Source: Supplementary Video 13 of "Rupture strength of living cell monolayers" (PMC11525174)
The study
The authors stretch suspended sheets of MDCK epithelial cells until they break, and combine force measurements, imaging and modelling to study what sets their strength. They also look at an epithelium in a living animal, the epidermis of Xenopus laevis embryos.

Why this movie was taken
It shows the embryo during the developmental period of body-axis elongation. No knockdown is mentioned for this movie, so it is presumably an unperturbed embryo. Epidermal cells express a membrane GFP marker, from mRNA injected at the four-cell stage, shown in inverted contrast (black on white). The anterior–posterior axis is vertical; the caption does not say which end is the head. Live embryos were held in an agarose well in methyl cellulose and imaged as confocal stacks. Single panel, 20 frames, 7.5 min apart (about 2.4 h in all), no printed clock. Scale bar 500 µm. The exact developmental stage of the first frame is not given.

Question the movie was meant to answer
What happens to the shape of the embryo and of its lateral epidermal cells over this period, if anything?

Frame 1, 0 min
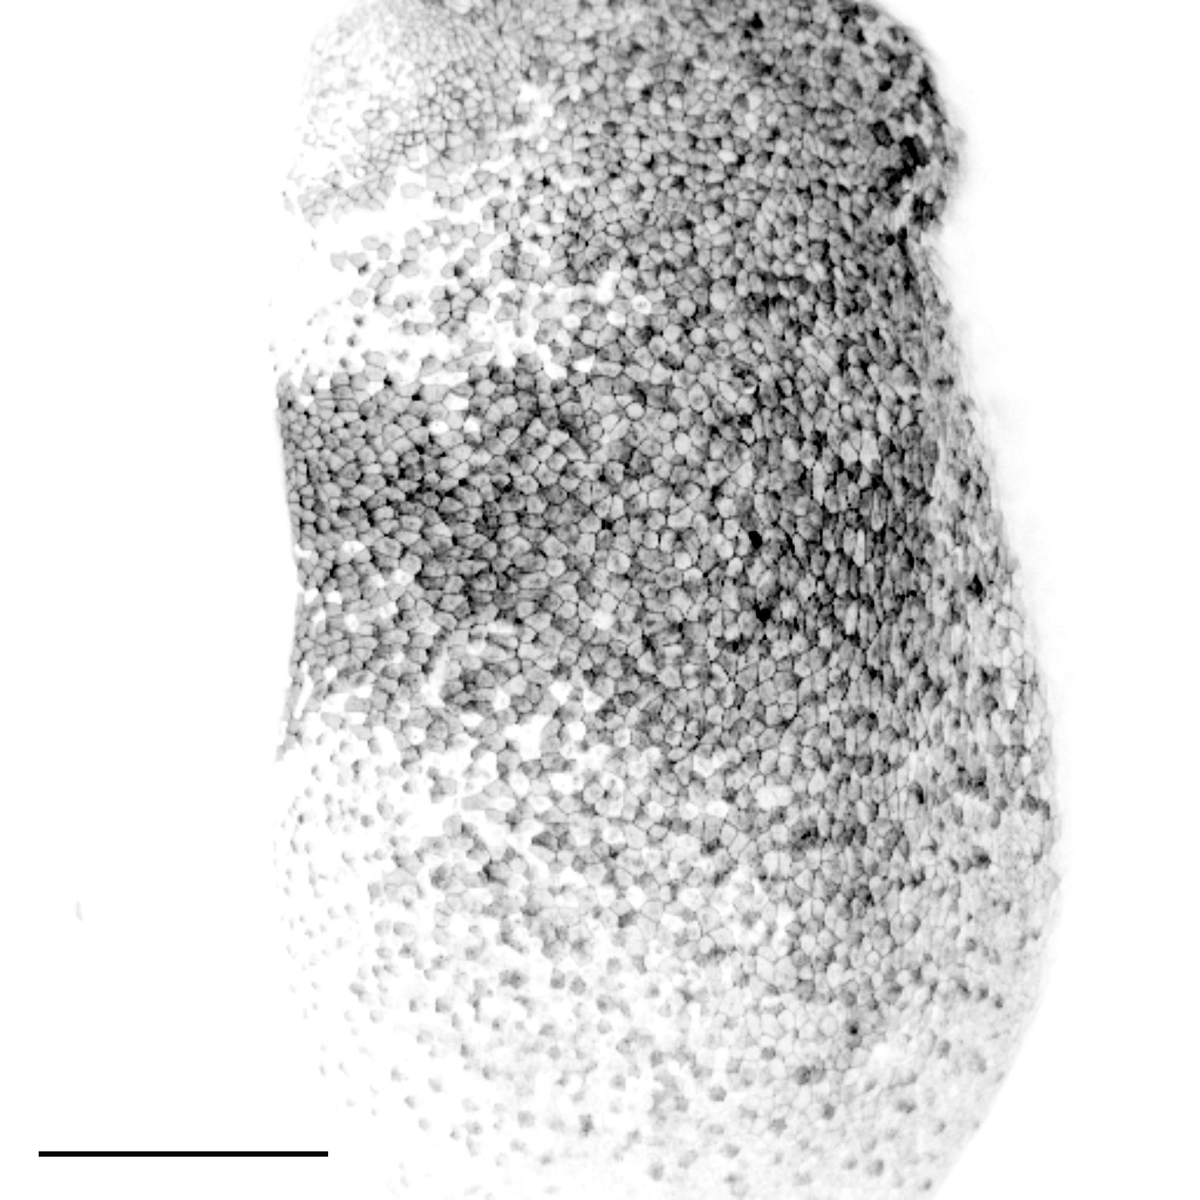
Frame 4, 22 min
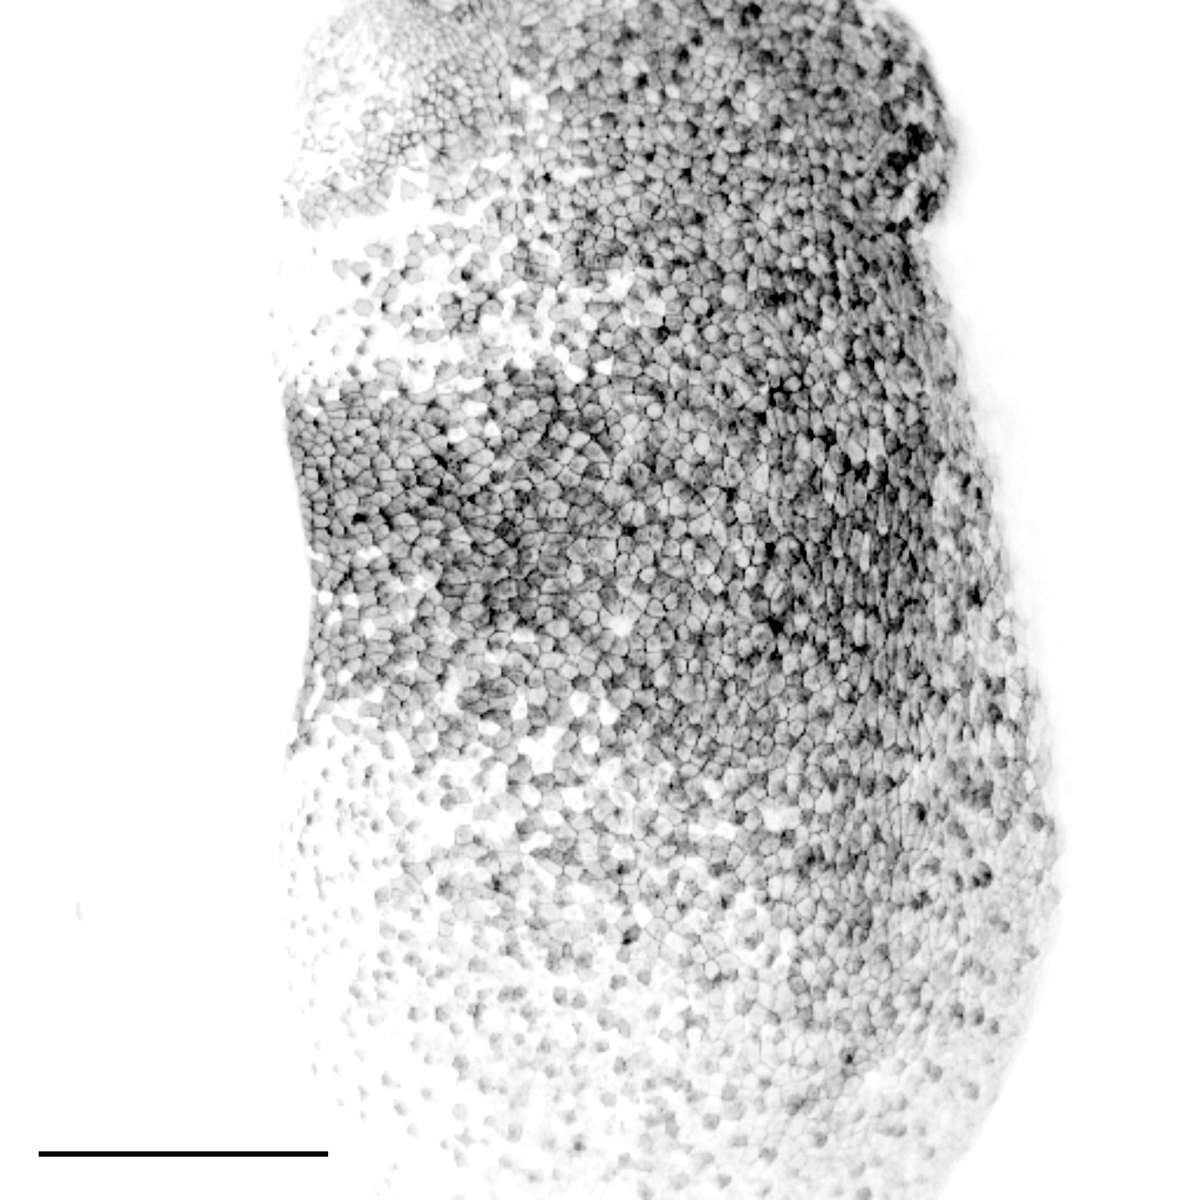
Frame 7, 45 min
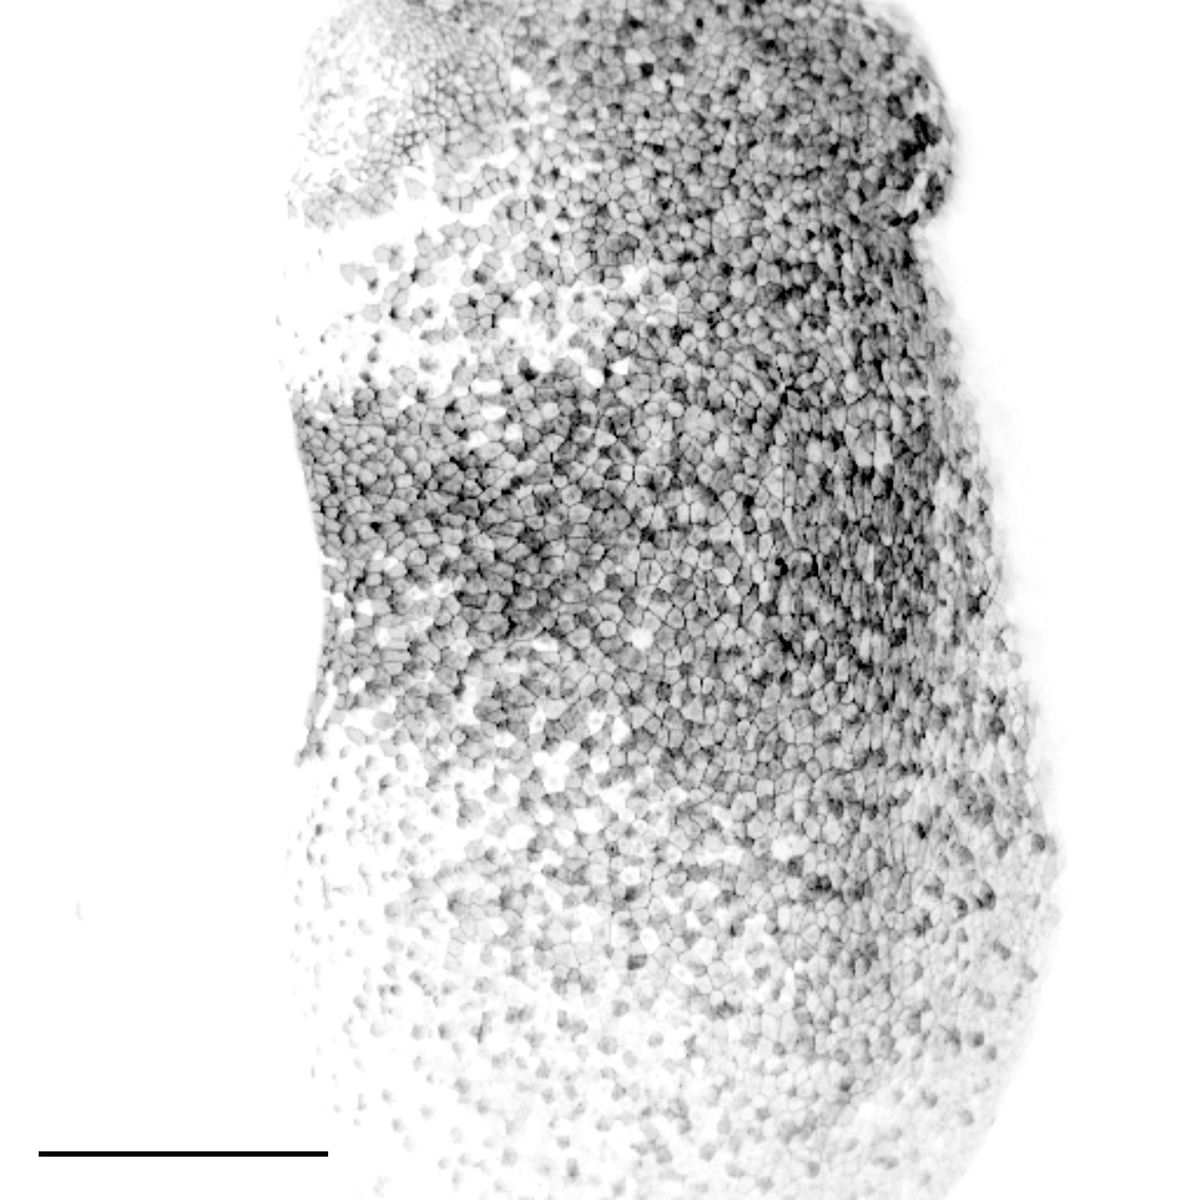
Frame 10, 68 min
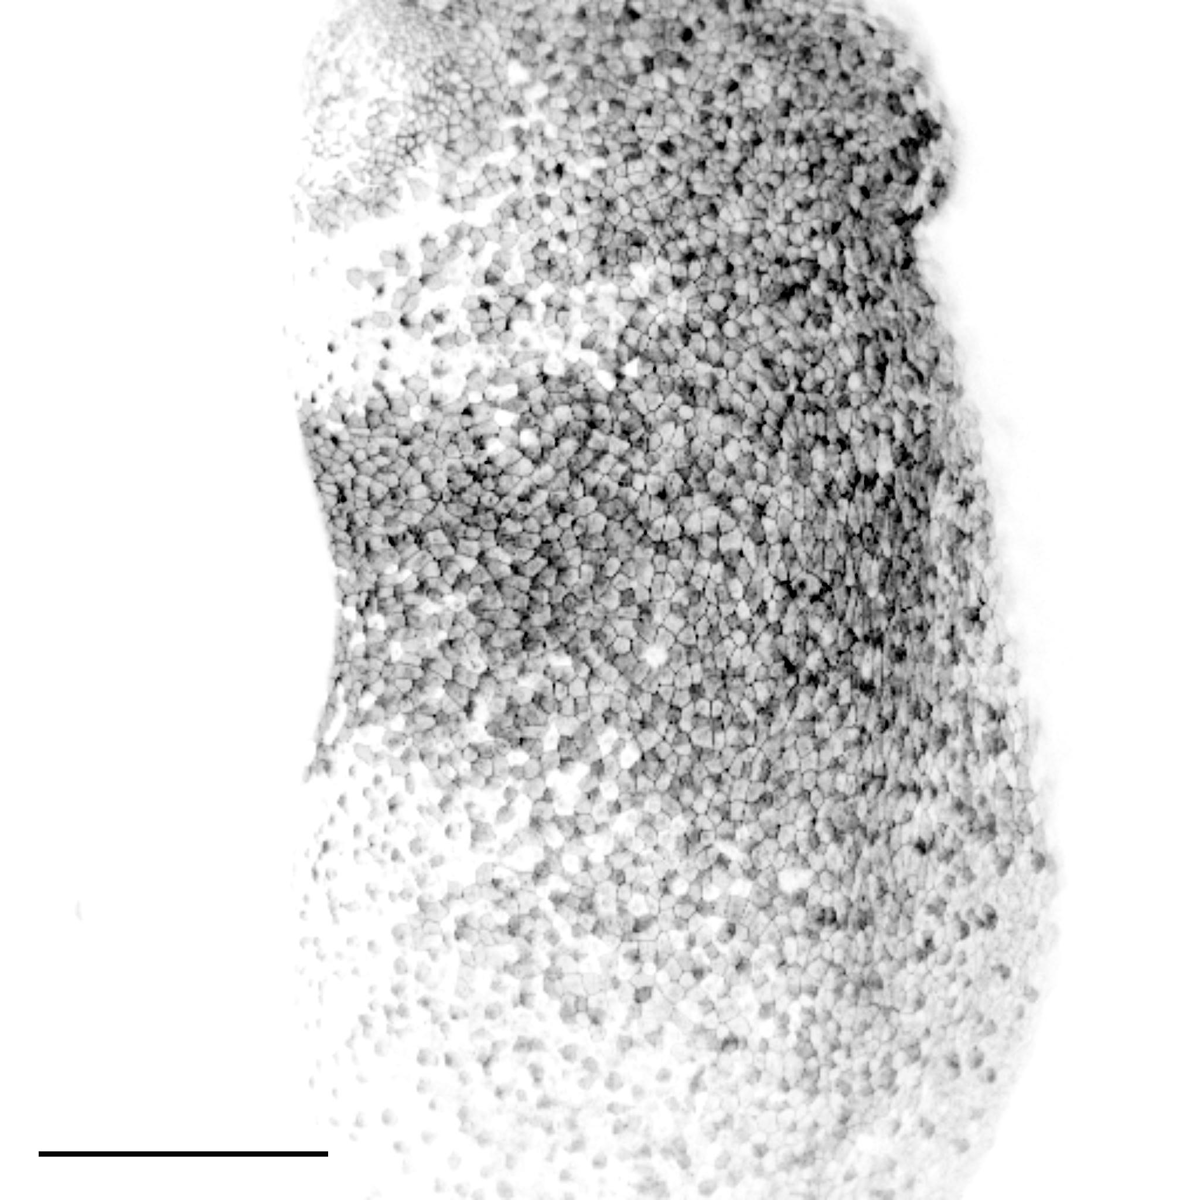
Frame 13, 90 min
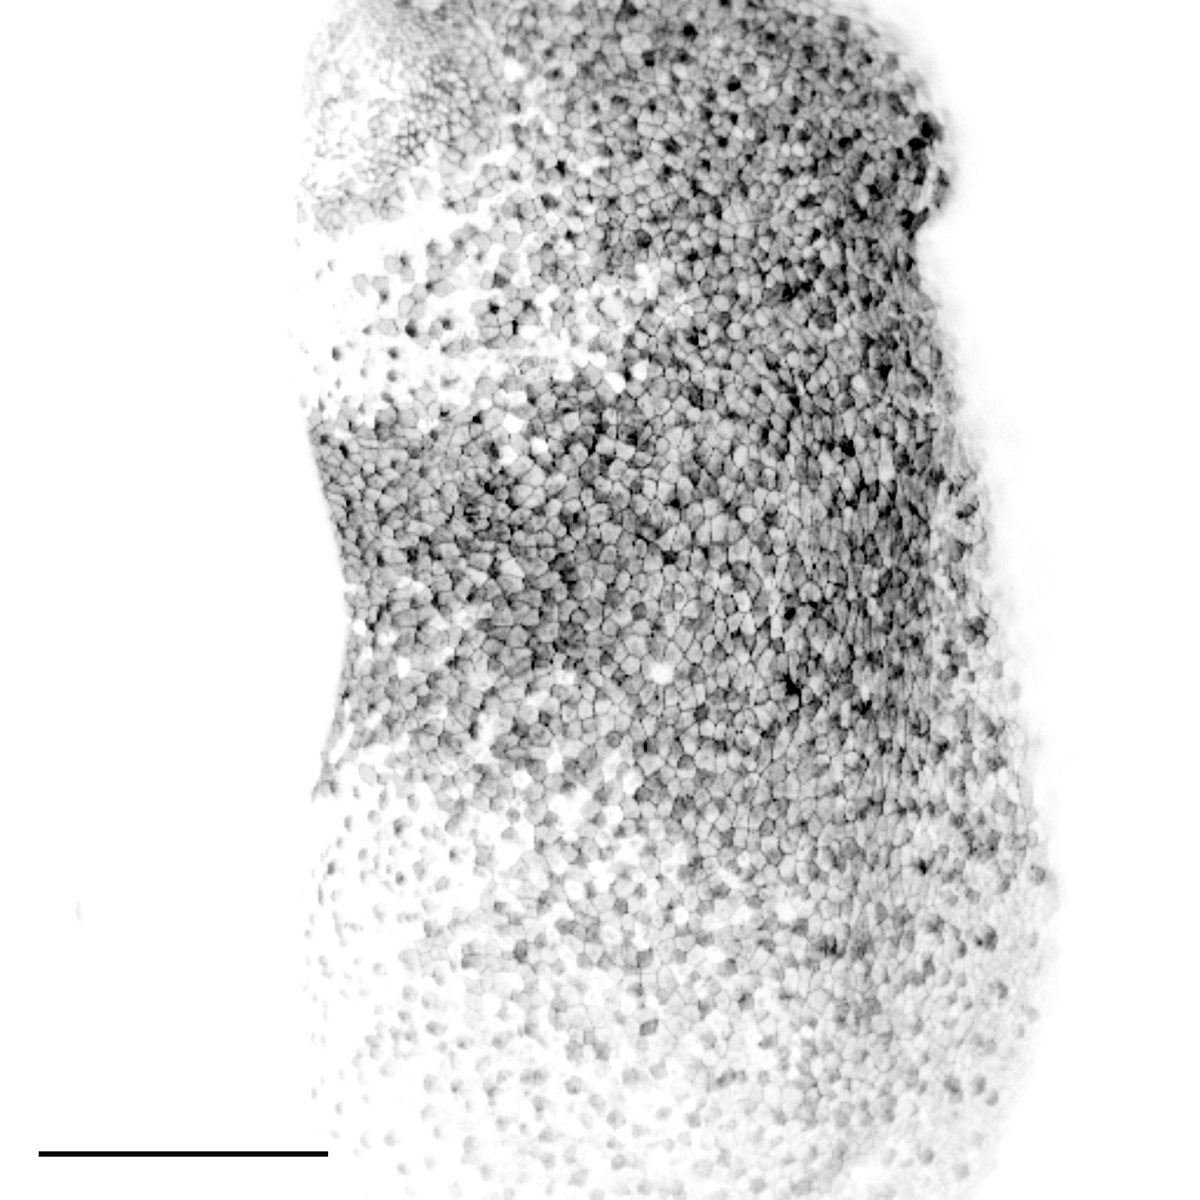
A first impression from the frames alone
Strongly labelled small faces open at cell corners and widen across the sheet while it is being stretched. Frames: small, strongly labelled spots at cell vertices become full polygons by the end, most clearly in the pale band, and stand out increasingly in the swollen end. In the pale flank beyond the waist, scattered labelled faces also look small and slanted early and rounder later, so the process is probably not limited to one end. Established: in Xenopus, multiciliated cells and ionocytes intercalate from the deep layer and expand apically at vertices. Inference: these are such cells, and the emergence coincides with axial extension. The open question is whether tissue stretch helps the faces open or whether the timing is simply developmental.

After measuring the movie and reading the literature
Small bright skin cells fill in as embryo lengthens
While a frog embryo lengthens, scattered small spots in two parts of its skin become brighter and some open into full cell faces, as expected for the known emergence of specialised skin cells, but on average they widen about as much as the sheet itself spreads, and not more where it stretches more along the body.

What counts against the finding comes first. Its title says small faces open and widen across the sheet. Measured with an outline that ignores overall brightness, they widen little more than the sheet itself spreads: 15 of 28 faces in the pale band and 54 of 96 in the swollen end exceed local areal strain. In the pale flank the signal falls, brightening in only 20 of 103, so that extension fails. In the mid region brightness does not change.

What survives is narrower. Spots brighten and fill in 25 of 28 pale-band tracks and 66 of 96 swollen-end tracks; random points carried with the tissue brighten in half of cases. By eye, individual dark corners or faint dots do become filled faces, but in a random gallery only about 7 of 20 and 4-5 of 20 tracks were clear examples. The corner origin is best seen in the swollen end.

The likely biology is ordinary. In this period, multiciliated cells and other deep cells push up between outer cells at corners and open a face. Size and probable stage fit, and the same stippled faces appear uncommented in the paper's stills and in the control panel of Video 14. No marker is present, so identity is inferred; gain of signal in existing cells or slight focus change remains possible.

Does stretch help? The cause is untested. Across 528 backward and 599 forward tracks, growth does not rise with local axial strain (rho -0.08 and -0.05). Growth simply proportional to axial strain would have given about 0.18-0.19, although this overstates power if few tracks are true openings. Areal strain shows a weak correlation that shrinks after allowing for starting size. A tissue-wide effect cannot be excluded by one embryo.

The source paper reports lateral cell elongation but not these cells. The nearest paper opened, PMC8270640, already tested the reader's question with markers: embryos that cannot elongate have multiciliated faces of 106 instead of 267 µm², and stretched explants have larger ones. What is left as new is a null local correlation in unmarked cells, at low confidence. A multiciliated-cell reporter at higher magnification, with the same strain map and an elongation-blocked embryo, would settle it.

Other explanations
1. Passive spreading with the sheet accounts for most of the average widening: about 55%. For: excess over areal strain near zero in band and mid, small in the swollen end. Against: does not explain brightening or the individual corner-to-face openings; ordinary faces barely enlarge.
2. Outer cells always present, gaining signal, or a focus change: about 15% as the main cause in band and swollen end; a leading possibility in the flank. For: mosaic label, small faces, falling sharpness index, brightening firmer than widening. Against: peak and fill rise, random points do not, some faces go from almost nothing to filled.
3. Local stretch speeds opening: about 7%. For: weak areal correlation. Against: axial correlation absent, with enough power to detect proportional coupling; signs differ among regions.
4. Rounding, division or extrusion: about 3%. Against: gradual persistence in the tracks viewed.

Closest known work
PMC8270640 (opened), nearest: Xenopus multiciliated faces expand first by pushing, later by tissue pulling; with elongation blocked they reach 106 vs 267 µm², and stretching explants raises them to 409 vs 210 µm². Same: the open question, answered with markers and interventions. Different: fixed-stage and explant comparisons, no per-cell strain map in a live whole embryo.
PMC12274442 (opened): emergence at corners with insertion stage 18 to 24, live membrane-GFP imaging; cites mesoderm stretch affecting multiciliated-cell size. No strain map in the passages read.
PMC9616887 (opened): precursors pull on corners, insert and expand, at higher resolution.
PMC5483018 (not opened): lists the epidermal cell types.
LEFT AS NEW: only a null local correlation in one embryo with unmarked cells.

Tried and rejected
Widening beyond passive spreading: mostly not shown. Extension to the pale flank: rejected as stated, signal falls (20 of 103 brighten). A wave of newly appearing faces: counts flat or falling. Axial strain coupling: absent. First strain script failed, rerun as a check. Flow field agrees with template matching (median difference 0.41 px). Track check by gallery: a minority are clear openings, and some tracks slip, which dilutes both growth and correlation. The random-point null tests brightening only; it does not control for choosing dark spots. The power simulation assumes every track could respond to strain, so it overstates power if few are true openings.

